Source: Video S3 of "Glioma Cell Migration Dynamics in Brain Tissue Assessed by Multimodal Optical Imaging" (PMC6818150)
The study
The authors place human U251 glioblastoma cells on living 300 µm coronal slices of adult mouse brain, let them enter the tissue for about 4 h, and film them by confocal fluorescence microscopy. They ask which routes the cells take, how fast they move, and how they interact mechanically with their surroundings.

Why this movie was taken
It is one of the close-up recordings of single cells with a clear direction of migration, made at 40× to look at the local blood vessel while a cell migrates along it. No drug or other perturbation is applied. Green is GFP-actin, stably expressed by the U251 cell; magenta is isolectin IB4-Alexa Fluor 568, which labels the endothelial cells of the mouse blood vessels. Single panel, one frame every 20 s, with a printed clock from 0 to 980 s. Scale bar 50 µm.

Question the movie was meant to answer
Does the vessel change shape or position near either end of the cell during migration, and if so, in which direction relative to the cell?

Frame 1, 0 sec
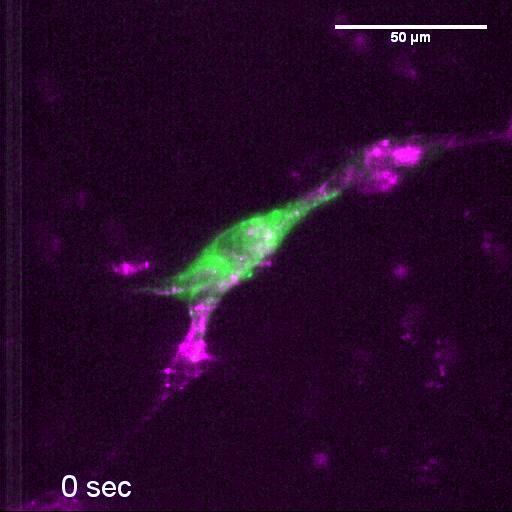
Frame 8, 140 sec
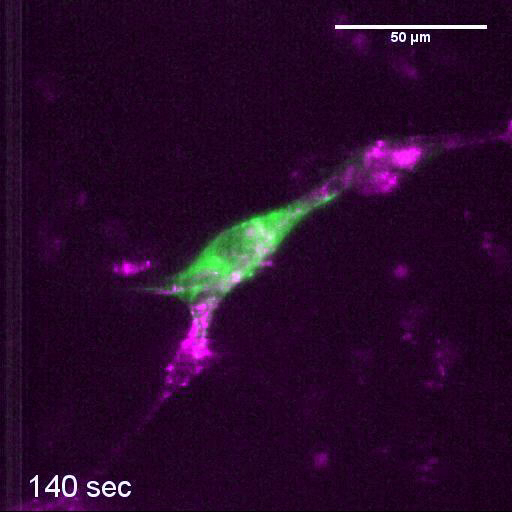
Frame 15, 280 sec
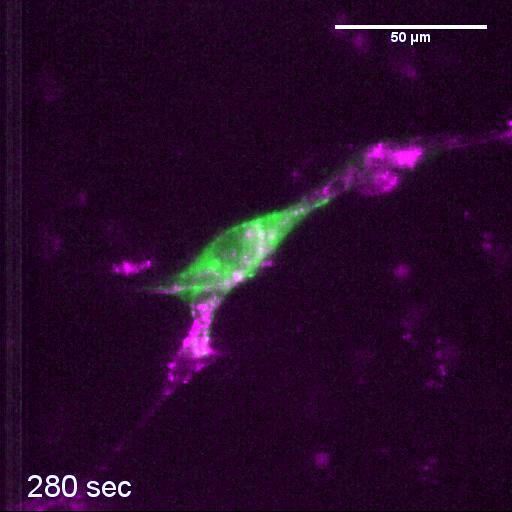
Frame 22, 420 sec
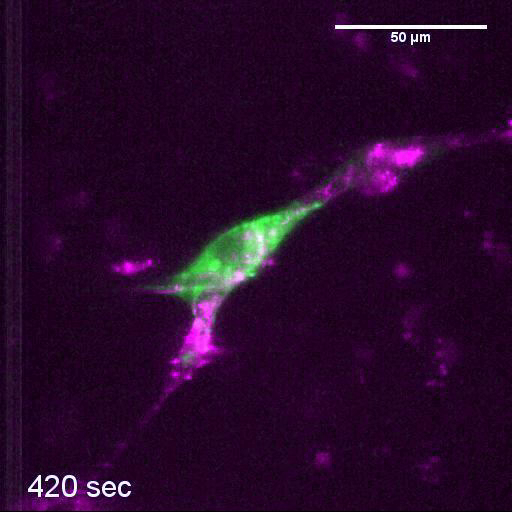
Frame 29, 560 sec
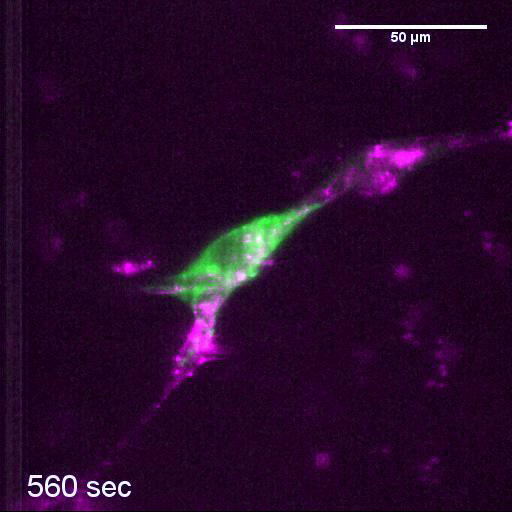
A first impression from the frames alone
Isolectin-positive spots that travel with a human tumour cell: possible uptake of mouse material. Seen: pale, double-signal spots lie over the cell body, become easier to see from about 220-300 s, and one group moves forward with the nucleus by about 4-5 µm while others stay or shift rearward with the vessel. Established: IB4 binds terminal alpha-galactose, an epitope that human cells normally lack, so a human U251 cell should not label strongly by itself. Inference: the travelling spots may be mouse vessel or matrix fragments, or free lectin, taken up by the tumour cell. Biting or internalising the wall it grips would be a different kind of interaction from mechanical pulling. Projection overlap and channel bleed-through remain possible.

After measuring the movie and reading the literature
Vessel-dye spots ride forward with one tumour cell
In one of two human brain-tumour cells filmed close up, a cluster of vessel-dye spots behind the nucleus moves forward with the cell while vessel marks around it slide backward, so the cell probably carries the spots; whether they are inside it is untested, and because the dye was left on cells and tissue together for four hours, uptake of free dye explains them more simply than biting off vessel wall.

A human glioblastoma cell crawls along a mouse capillary. Does it carry vessel label, and was that label bitten off the wall? The tests that would settle this are missing: no depth data for this cell, no tumour cells with lectin alone, no organelle marker, no single-label control. The one available repeat, a second cell at 40x, does not show the cluster. The finding therefore rests on 1 of 2 cells.

In that cell, a magenta cluster sits behind the nucleus from the first frame. Over about 900 s the nuclear region advances 5.8 µm and the cluster 4.5 µm, while four of four vessel-associated marks move 2-4 µm rearward and a fifth magenta mark stays put. A mark on the wall should follow the wall around it, so the cluster is probably carried by the cell. The tracking is not perfect: a second run gave 3.3 µm for the cluster, the lower spot stalled for 300 s, and the upper one slipped back once.

Green leakage is an unlikely source but is not excluded. One very bright green region has a magenta-to-green ratio of 0.14, far below the spots; another has 0.48, perhaps because real magenta underlies it, and fine-scale correlation rises to 0.28 late in the film.

No capture was clearly seen. The cluster sharpens without a sustained rise in its mean. Total magenta over the cell ends lower, but that measure includes vessel and a shrinking area. Small leading-side spots do brighten after 540 s; their cause is unknown.

Methods give the ordinary explanation. Isolectin was put in the dish with tumour cells and slice, left 4 h, then washed. Cells commonly take up such proteins into vesicles near the nucleus (established knowledge); another glioblastoma line takes up fluorescent dextran. I put carriage by the cell at 70%, free lectin as main source at 45%, vessel material at 15%, and a labelled mouse cell or fragment dragged outside at 15%. Absence in the second cell counts against uniform dye uptake too.

Fig 5A shows the spots unmarked and its kymographs miss the cell body. Fig S1B shows label apparently wrapped by other cells. No mention of travelling spots was found, though late Results and Discussion were not read line by line. The nearest paper reports glioblastoma cells bending vessels and exchanging cytoplasm with pericytes. What is left as new is small: one cell's spots moving against the vessel, source unknown.

The decisive test: lectin on U251 cells alone, and slices labelled and washed before cells are added.

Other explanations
1. Vessel or matrix material taken up, 15%. For: the cell deforms the labelled wall; spots are bright and discrete; absent in the second cell, which uniform dye uptake would not predict. Against: 0 capture events clearly seen in 980 s (the brightening leading-side spots, a check, are unexplained); not separable from free lectin.
2. Labelled mouse perivascular cell or loose fragment dragged outside the tumour cell, 15%. For: labelled blobs are common in the field; lectins can label macrophages/microglia; how depth was handled in this 40x movie is not stated. Against: net motion resembles the nucleus and opposes nearby wall marks.
3. Vessel wall seen through the cell and moved elastically, 8% for the moving cluster. For: it explains the edge spot, beads and possibly fin; the lower spot lies near the vessel line and stalls; Fig S1B shows label apparently wrapped by other cells. Against: 4 of 4 flanking vessel marks go the other way.
4. GFP bleed-through or autofluorescence, 7%. For: crescent ratio 0.48, rising fine-scale correlation; no controls. Against: another very bright green region has ratio 0.14, and cluster spots reach 115-200 above background.

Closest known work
PMC4102477 (opened in passages): nearest. GFP-actin glioblastoma cells bend vessels in brain tissue, pass cytoplasm to pericytes and form double-labelled fusion hybrids. Same: a tumour cell remodels a vessel and label mixes between cells. Differs: reported transfer is tumour to pericyte or by fusion, not lectin spots travelling behind the nucleus. Left as new: only one cell's spots moving against the vessel, source unknown.
PMC9306097 (opened in passages): glioblastoma U373-MG cells show vesicles filled with fluorescent 70 kDa dextran, shown under trehalose; control uptake over 3 h was measured as the reference. Same: tracer uptake within hours. Differs: dextran, drug-stimulated, no lectin, not U251.
PMC8584019 (opened in passages): lectins for rodent vessels; notes lectins can label macrophages/microglia. No tumour cells.
PMC9358840 (not opened): neutrophil trogocytosis during transendothelial migration.
PMC1175063 (not opened; abstract): alpha-Gal expression lost in Old World primates including man.

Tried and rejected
Threshold- and minimum-based nuclear centroid: unstable or picked the window border; replaced by template matching. Centroid tracking of single spots: jumped, and two tail seeds merged. Bottom-ROI drift: unreliable. Spots first appearing at 220-300 s: rejected for the cluster, which is present at frame 1; not resolved for the leading-side spots. Bleed-through as main source of the spots: unlikely but without controls. Repeat in mmc5: no discrete moving cluster. Literature searches found no direct report of lectin uptake by glioma cells; they match titles and abstracts only.

